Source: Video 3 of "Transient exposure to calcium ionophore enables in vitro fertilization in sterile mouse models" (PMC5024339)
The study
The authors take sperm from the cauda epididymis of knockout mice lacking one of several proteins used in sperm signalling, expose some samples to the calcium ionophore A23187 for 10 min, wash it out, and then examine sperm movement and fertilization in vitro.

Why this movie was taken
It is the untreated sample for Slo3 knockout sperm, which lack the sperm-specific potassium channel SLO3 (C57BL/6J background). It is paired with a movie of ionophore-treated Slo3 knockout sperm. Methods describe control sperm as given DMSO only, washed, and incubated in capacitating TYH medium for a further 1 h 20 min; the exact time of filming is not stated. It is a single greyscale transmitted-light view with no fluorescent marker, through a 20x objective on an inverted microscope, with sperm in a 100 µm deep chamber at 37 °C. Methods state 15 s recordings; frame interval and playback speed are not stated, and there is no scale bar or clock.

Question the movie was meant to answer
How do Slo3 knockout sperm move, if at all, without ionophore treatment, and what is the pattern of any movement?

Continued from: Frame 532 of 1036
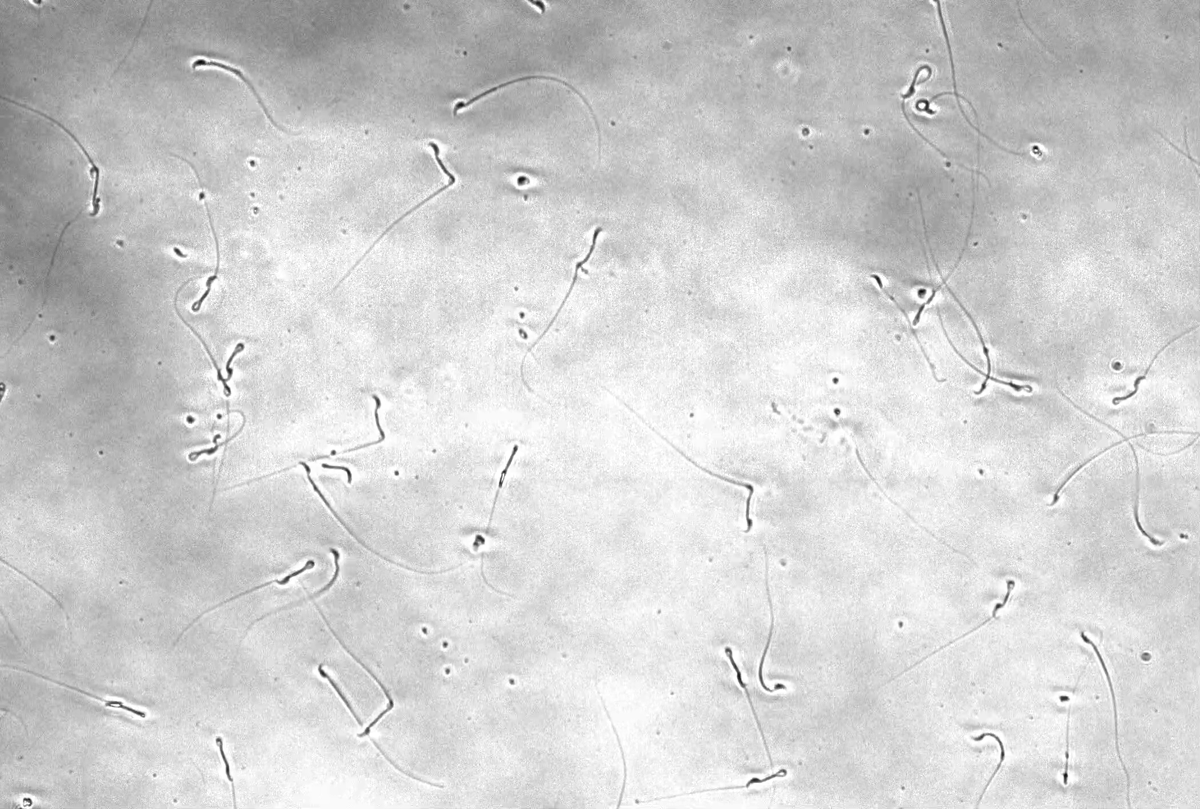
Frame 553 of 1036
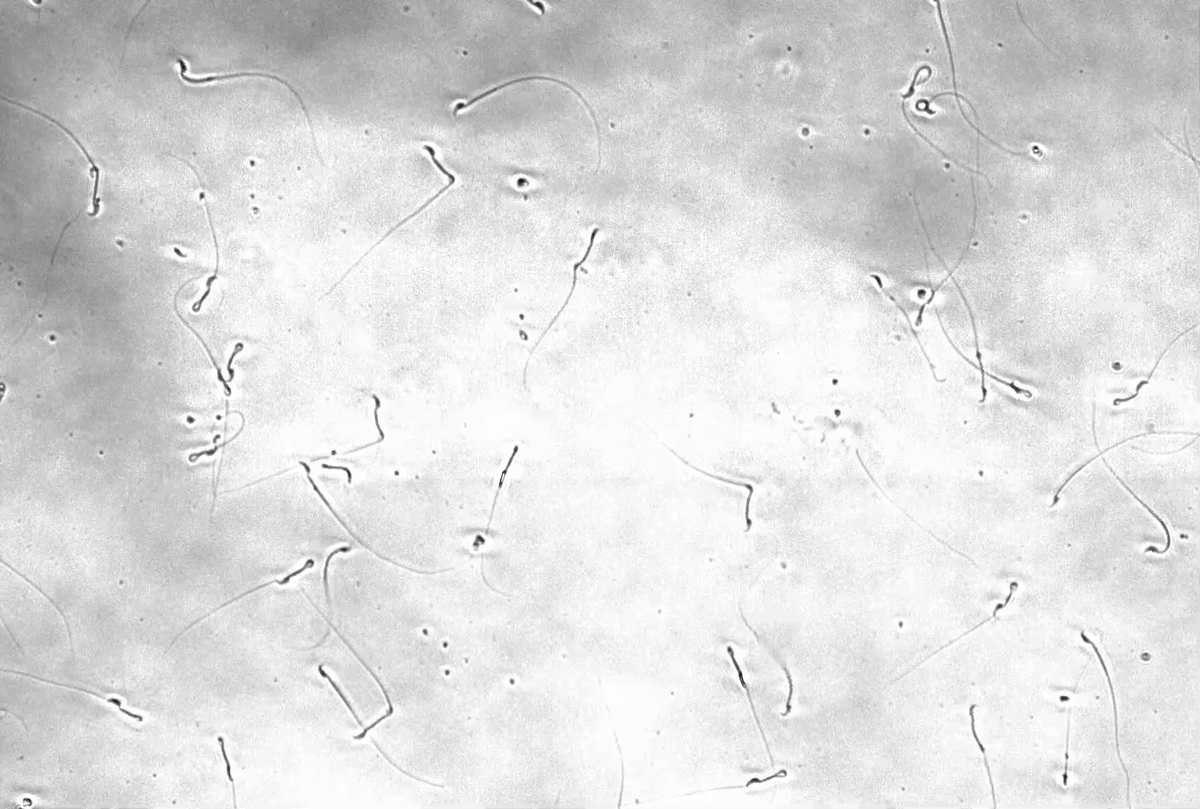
Nearly all the free Slo3-null swimmers reverse their anterior bend in this interval, so their dynein switching alternates between opposing sides, even where one side dominates. The mid-depth swimmer opens its deep hook and straightens, leaving an arc on the same side further down the tail, then forms a slight opposite curve behind the head. Its beat is therefore better described as strongly asymmetric than strictly one-sided, correcting my earlier reading. The swimmer past the crossed tails does the reverse, trading a shallow bend for a sharp hook with no clear net advance. The sperm near the top edge and the one beyond the second folded cell also reverse.

Timing differs between cells: the curled sperm near the lower edge holds its curl, then opens in only a few frames, whereas the mid-depth swimmer straightens gradually. That could reflect elastic recoil adding to dynein force, though this is a guess. Hairpins and most elbows keep their shape.

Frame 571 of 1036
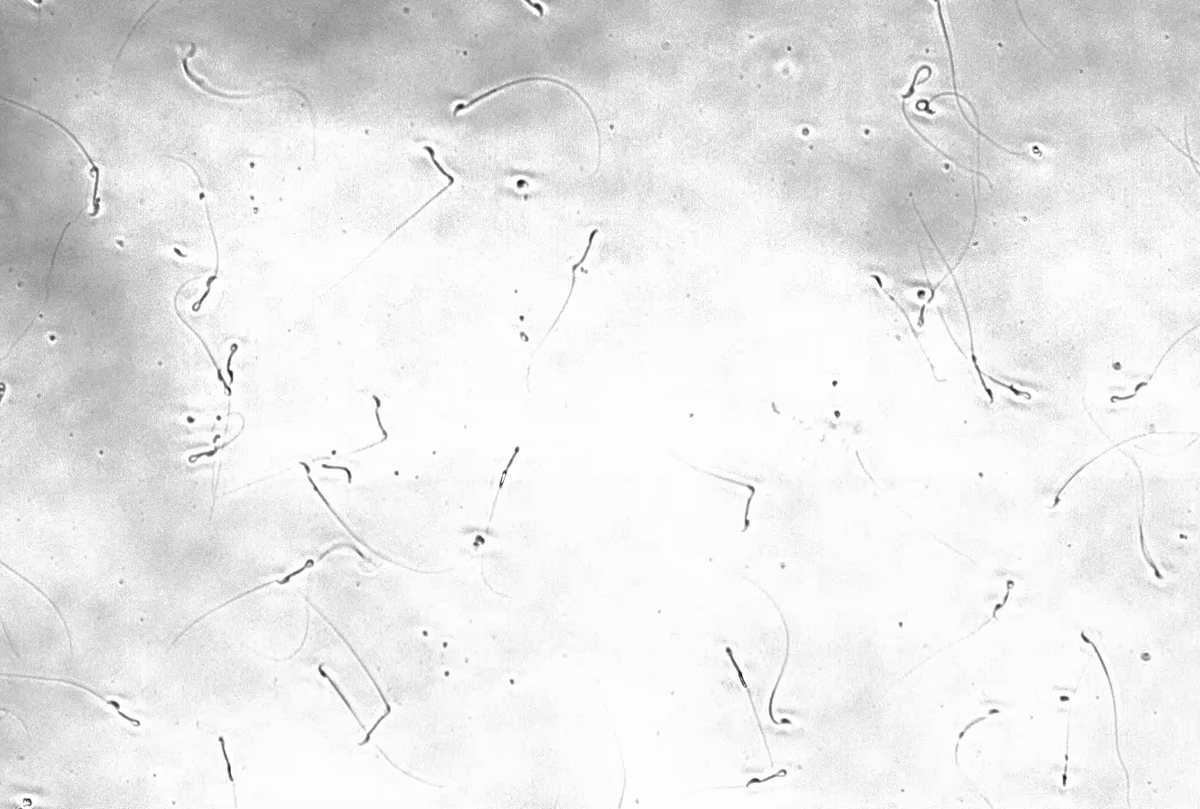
The free Slo3-null swimmers are each handing an old bend down the tail while dynein starts the opposite bend near the head. The mid-depth swimmer makes this clear: its slight curve moves tailward and a sharp hook forms behind the head, on the same side as its earlier hooks. The weak stroke is therefore a real propagated wave, but it stays shallower than the return stroke, which supports strong asymmetry without revealing its cause.

The swimmer past the crossed tails does the reverse. Its hook blurs as it releases and opens within several frames to a nearly straight anterior tail, for a small forward gain. The sperm beyond the second folded cell tightens its hook, then starts to release it as its head pushes onward.

The cell near the lower edge straightens, then curls to the side opposite its previous curl, so its beat is two-sided. This bend builds over more than ten frames, much more slowly than the last one opened, which fits a quick release followed by slower motor-driven growth. Hairpins and most elbows keep their folds.

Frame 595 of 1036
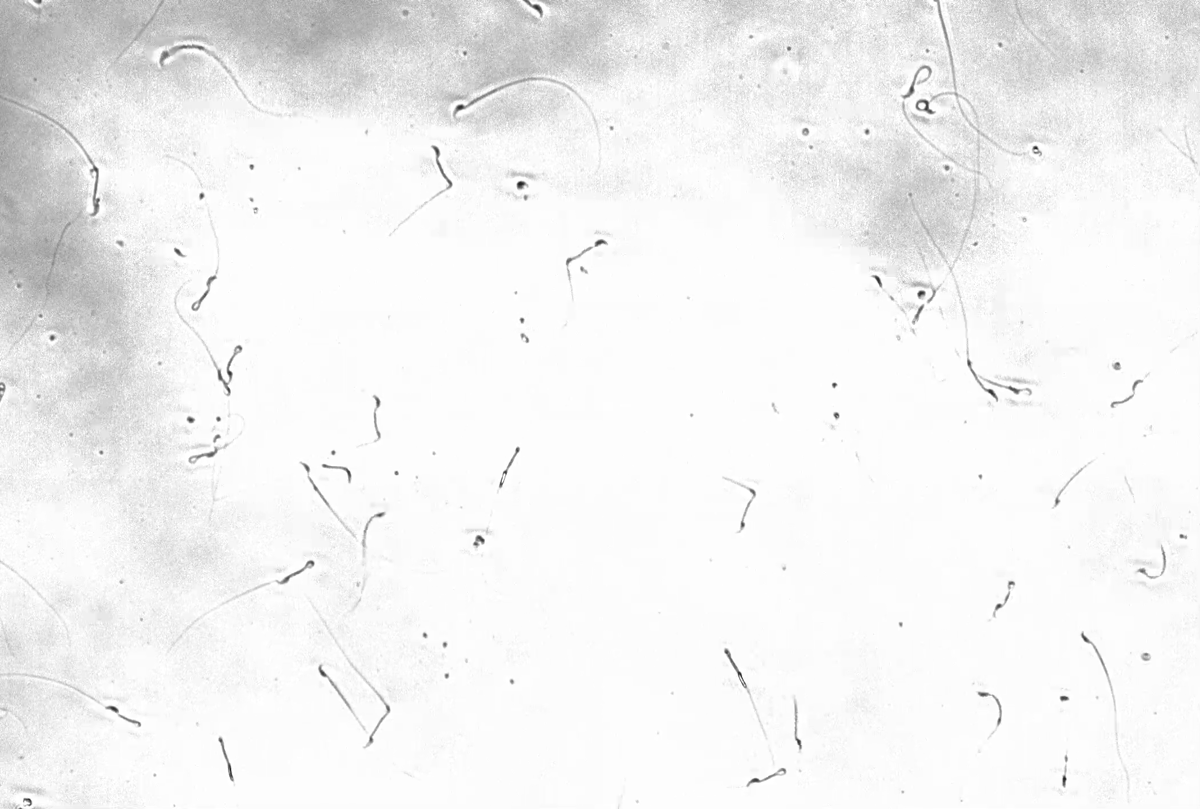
Dynein switching now drives a clear side-to-side reversal in four free Slo3-null swimmers, each out of step with the others. The sperm near the top edge straightens, creeps forward, then arches its anterior tail the opposite way. The one at the second folded cell swings its head from below to above the tail quickly, then largely keeps that new curve. The mid-depth swimmer holds its sharp hook at first, opens it within about four frames and then stays nearly straight, so a fast release is followed by a slower phase. The swimmer past the crossed tails hooks more gradually into a tight C, with no clear gain.

The curling cell near the lower edge straightens and bends to the other side, so its curls are not one-sided. The mid-field elbow closes again, while most hairpins do not change. Distal tails seem to fade as the background brightens, so their wave cannot be judged here.

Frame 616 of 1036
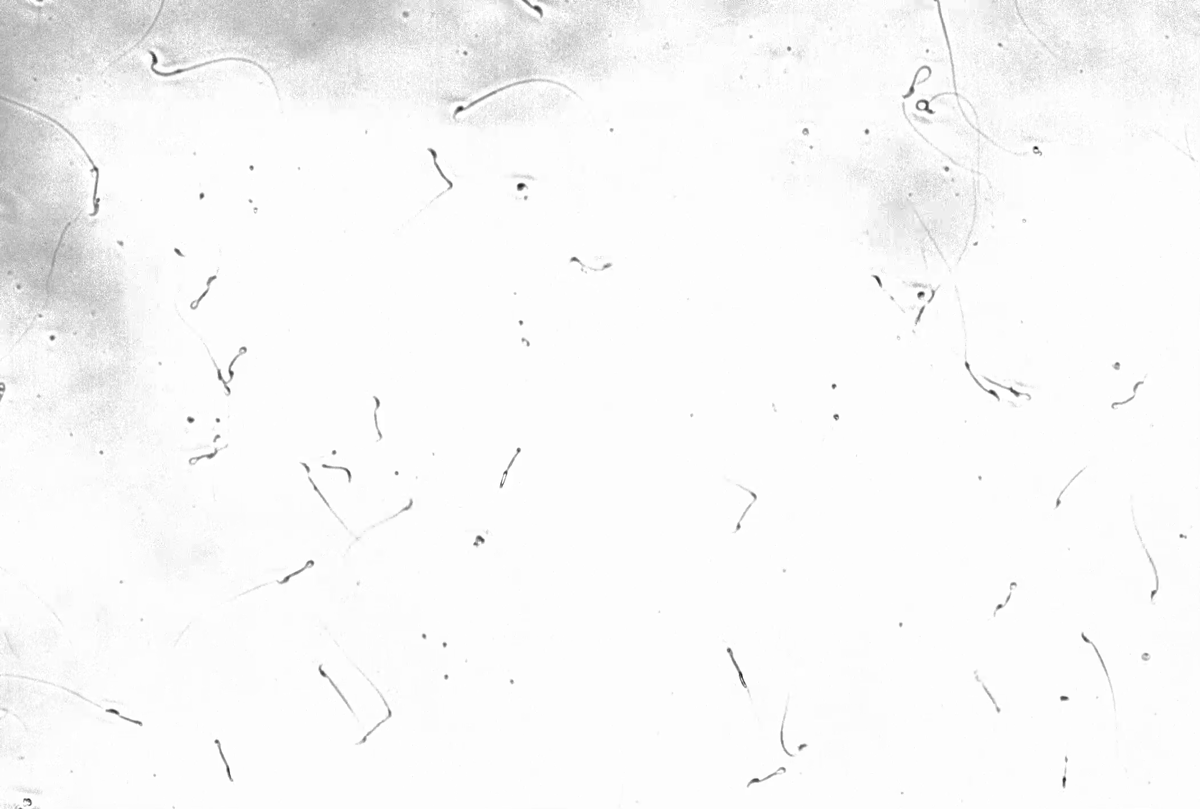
Several Slo3-null swimmers now show a hold-and-release beat: dynein builds a bend over many frames, then the anterior tail springs open. The sperm beyond the second folded cell deepens its hook, blurs as it releases within about four frames, and ends nearly straight with its head further forward. A curled neighbour near the lower edge holds its curl just as long and opens equally abruptly. Because each image is repeated for about three frames, these releases take only one or two images, far less than the hold before them.

Accumulating bend stress may abruptly switch off one dynein group and let the opposite one take over, as such feedback has been proposed for other flagella [PMC4924999]; elastic recoil could still contribute. The pattern is not universal. The sperm in a tight C opens early and carries its head past straight, while the one near the top edge reverses gradually for a small gain, and another low in the field hooks steadily. The mid-field elbow swings its head further toward its tail, and the elbow below it tilts its midpiece by about 20 degrees, but most hairpins stay fixed.

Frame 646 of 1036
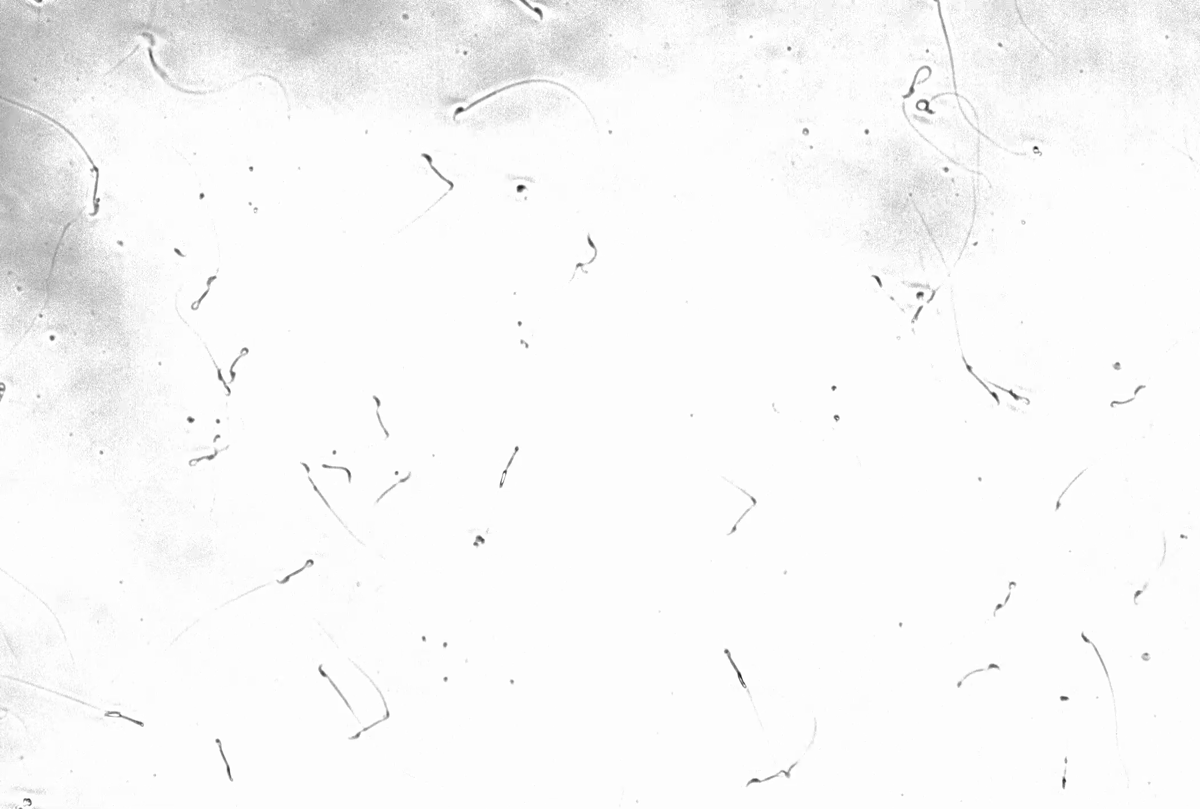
Dynein switching carries most free Slo3-null swimmers through a reversal or to the brink of one, and the pattern ranges from abrupt release to smooth propagation. The swimmer near the right edge tightens its hook for about 15 frames, then blurs as the hook starts to spring open, supporting hold-and-release. The large swimmer near the top edge instead deepens its hook, then unfolds it gradually over the last dozen or so frames, as the old bend moves tailward.

The curled sperm at the lower edge straightens, then bends the other way until its head meets a folded cell. The swimmer left of mid-field swings to the opposite side and back in about 30 frames, so it beats faster than the large swimmer, whose cycle takes about 60. Each beat still brings only a small step forward. The mid-field elbow swings its head round again, while the hairpins stay folded.

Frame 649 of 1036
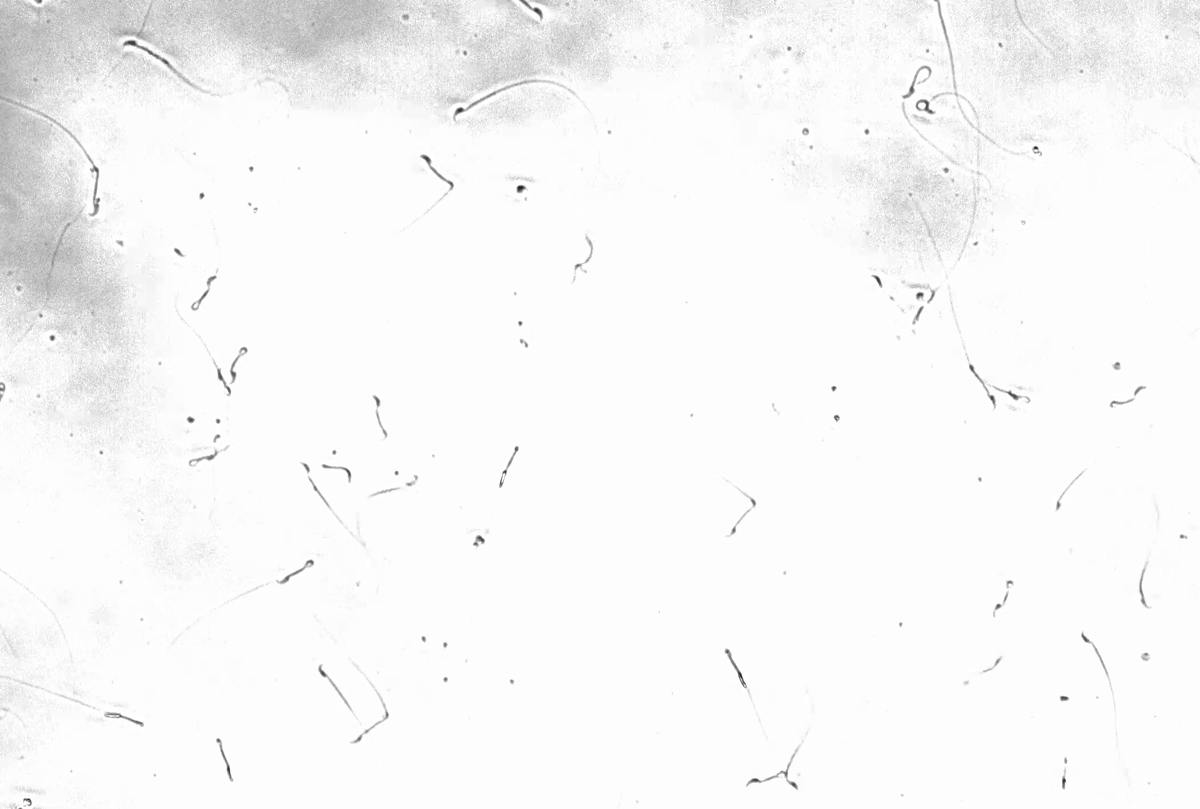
Dynein-driven bends are releasing in several free Slo3-null swimmers, so quickly that the change falls between one or two successive images. The swimmer near the right edge completes the release it had begun, swinging its head across its tail, straightening midway and ending with its anterior tail bowed the other way. This is the clearest fast reversal here, and it fits opposing dynein groups swapping over, perhaps helped by elastic recoil. A lower neighbour opens its arch almost straight.

The large swimmer near the top edge blurs as its head swings outward and its steep anterior bend flattens, so its reversal was not as uniformly gradual as I described. The sperm that had met the folded cell at the lower edge straightens, and its head now projects past that cell. The one left of mid-field instead hooks more sharply behind its head, so these cells are at different beat phases. Hairpins and most elbows do not change, and such brief strokes cannot show net travel.

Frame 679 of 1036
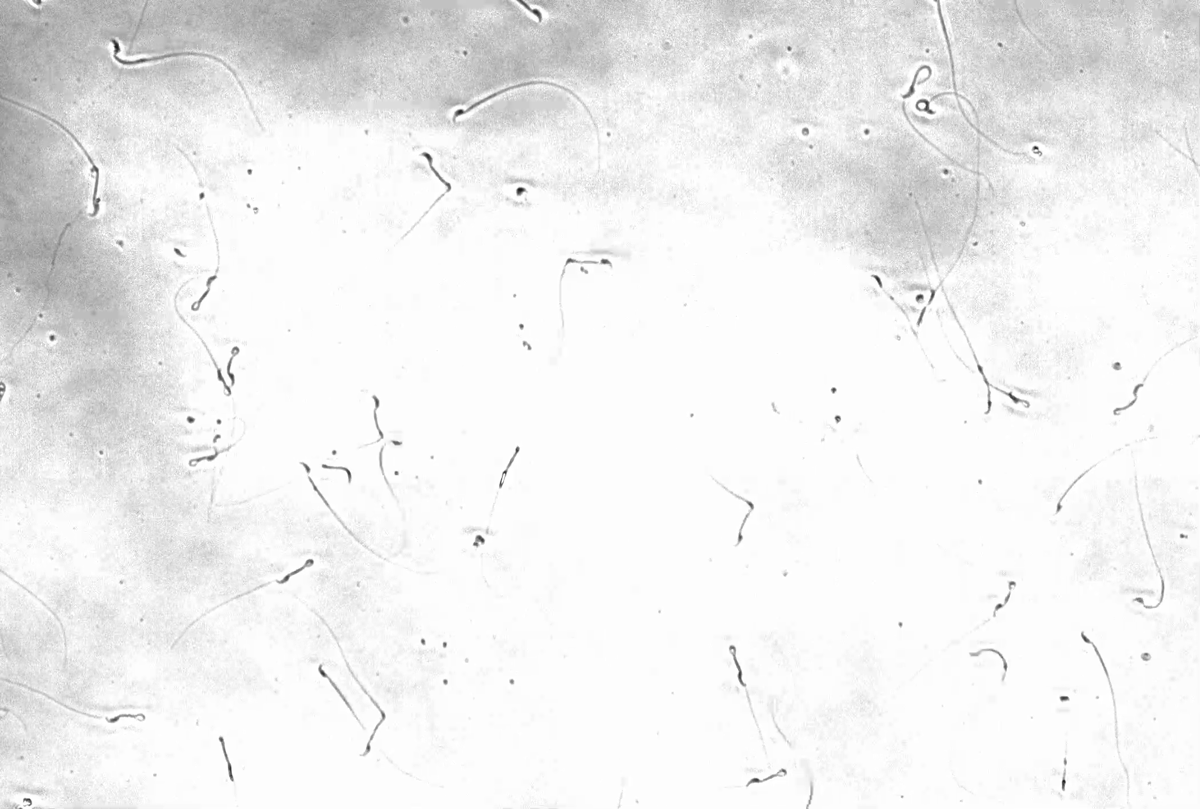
Dynein is rebuilding bends in the free Slo3-null swimmers, and one now gains clear ground. The sperm that crossed the folded cell at the lower edge pushes on until its head leaves the field, whereas the folded cell stays put.

After its rapid reversal, the swimmer near the right edge straightens and rebuilds a J-shaped hook over most of the interval, so a fast switch leads into a slower build-up. The arch of its lower neighbour tightens early and then turns its head round. The large swimmer near the top edge forms an S as its earlier bend moves tailward and a sharp opposite hook grows behind the head, with little advance. Left of mid-field, another sperm swings its anterior tail and ends across a bent neighbour.

The mid-field elbow straightens its curved midpiece and closes from wide open to roughly a right angle, and two other elbows swing their midpieces by about 30 degrees, so several folded tails are beating at once. Hairpins keep their folds. Distal tails regain contrast as the background darkens, so their earlier fading was not loss of structure.

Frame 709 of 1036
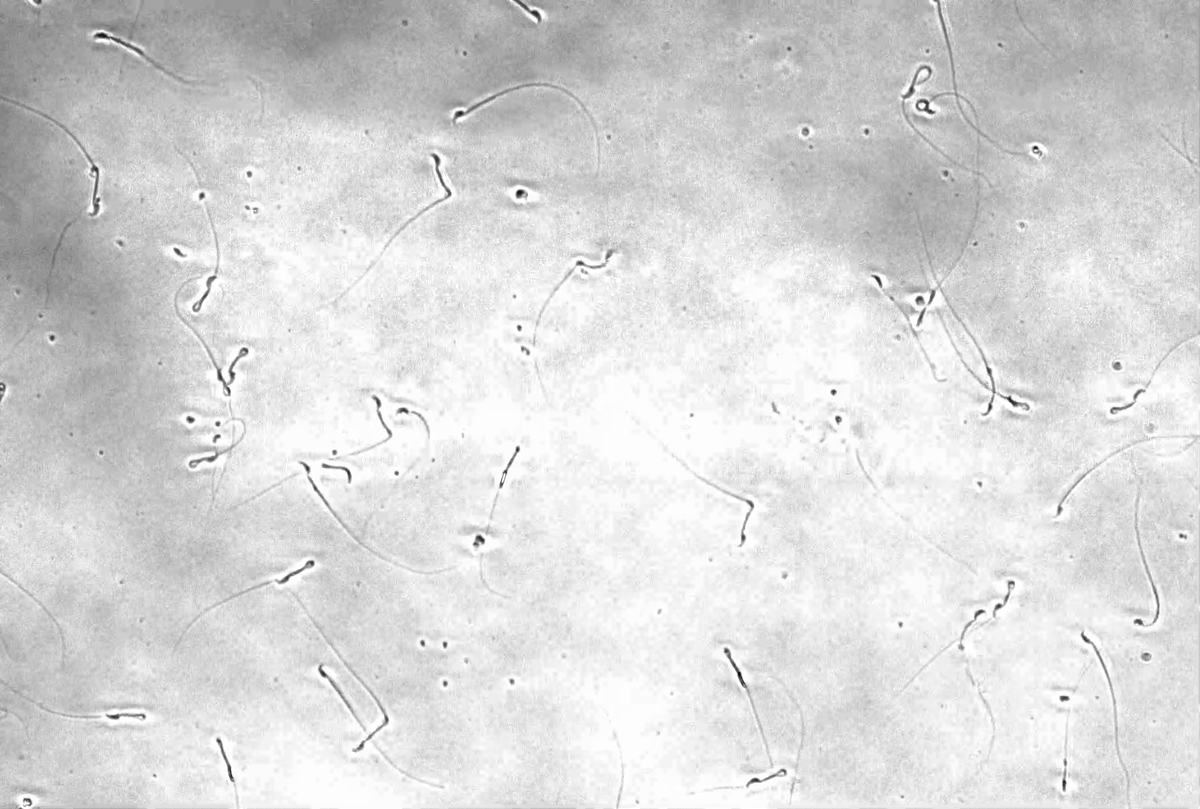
Dynein in the free Slo3-null swimmers keeps switching sides. The large swimmer near the top edge shows hold-and-release again: its hook persists for about 20 frames, then opens within about five, leaving the anterior tail almost straight and the head further out. The swimmer near the right edge opens its J-shaped hook early, stays nearly straight, then hooks again on the same side, consistent with an asymmetric beat. Its lower neighbour unrolls its arch and bends the opposite way, ending with its head near a folded cell. Left of mid-field, another sperm reverses from one side to the other.

The mid-field elbow adds the most: its head first dips, then lifts as the midpiece itself curves against the elbow and the angle opens. A bend within the midpiece strongly favours active sliding there, making the passive hinge I considered earlier unlikely as the sole cause. The persistent elbow could still spoil propulsion. Hairpins stay folded, while three other elbows swing their midpieces by 15 to 20 degrees, so small beats are common among angulated cells.

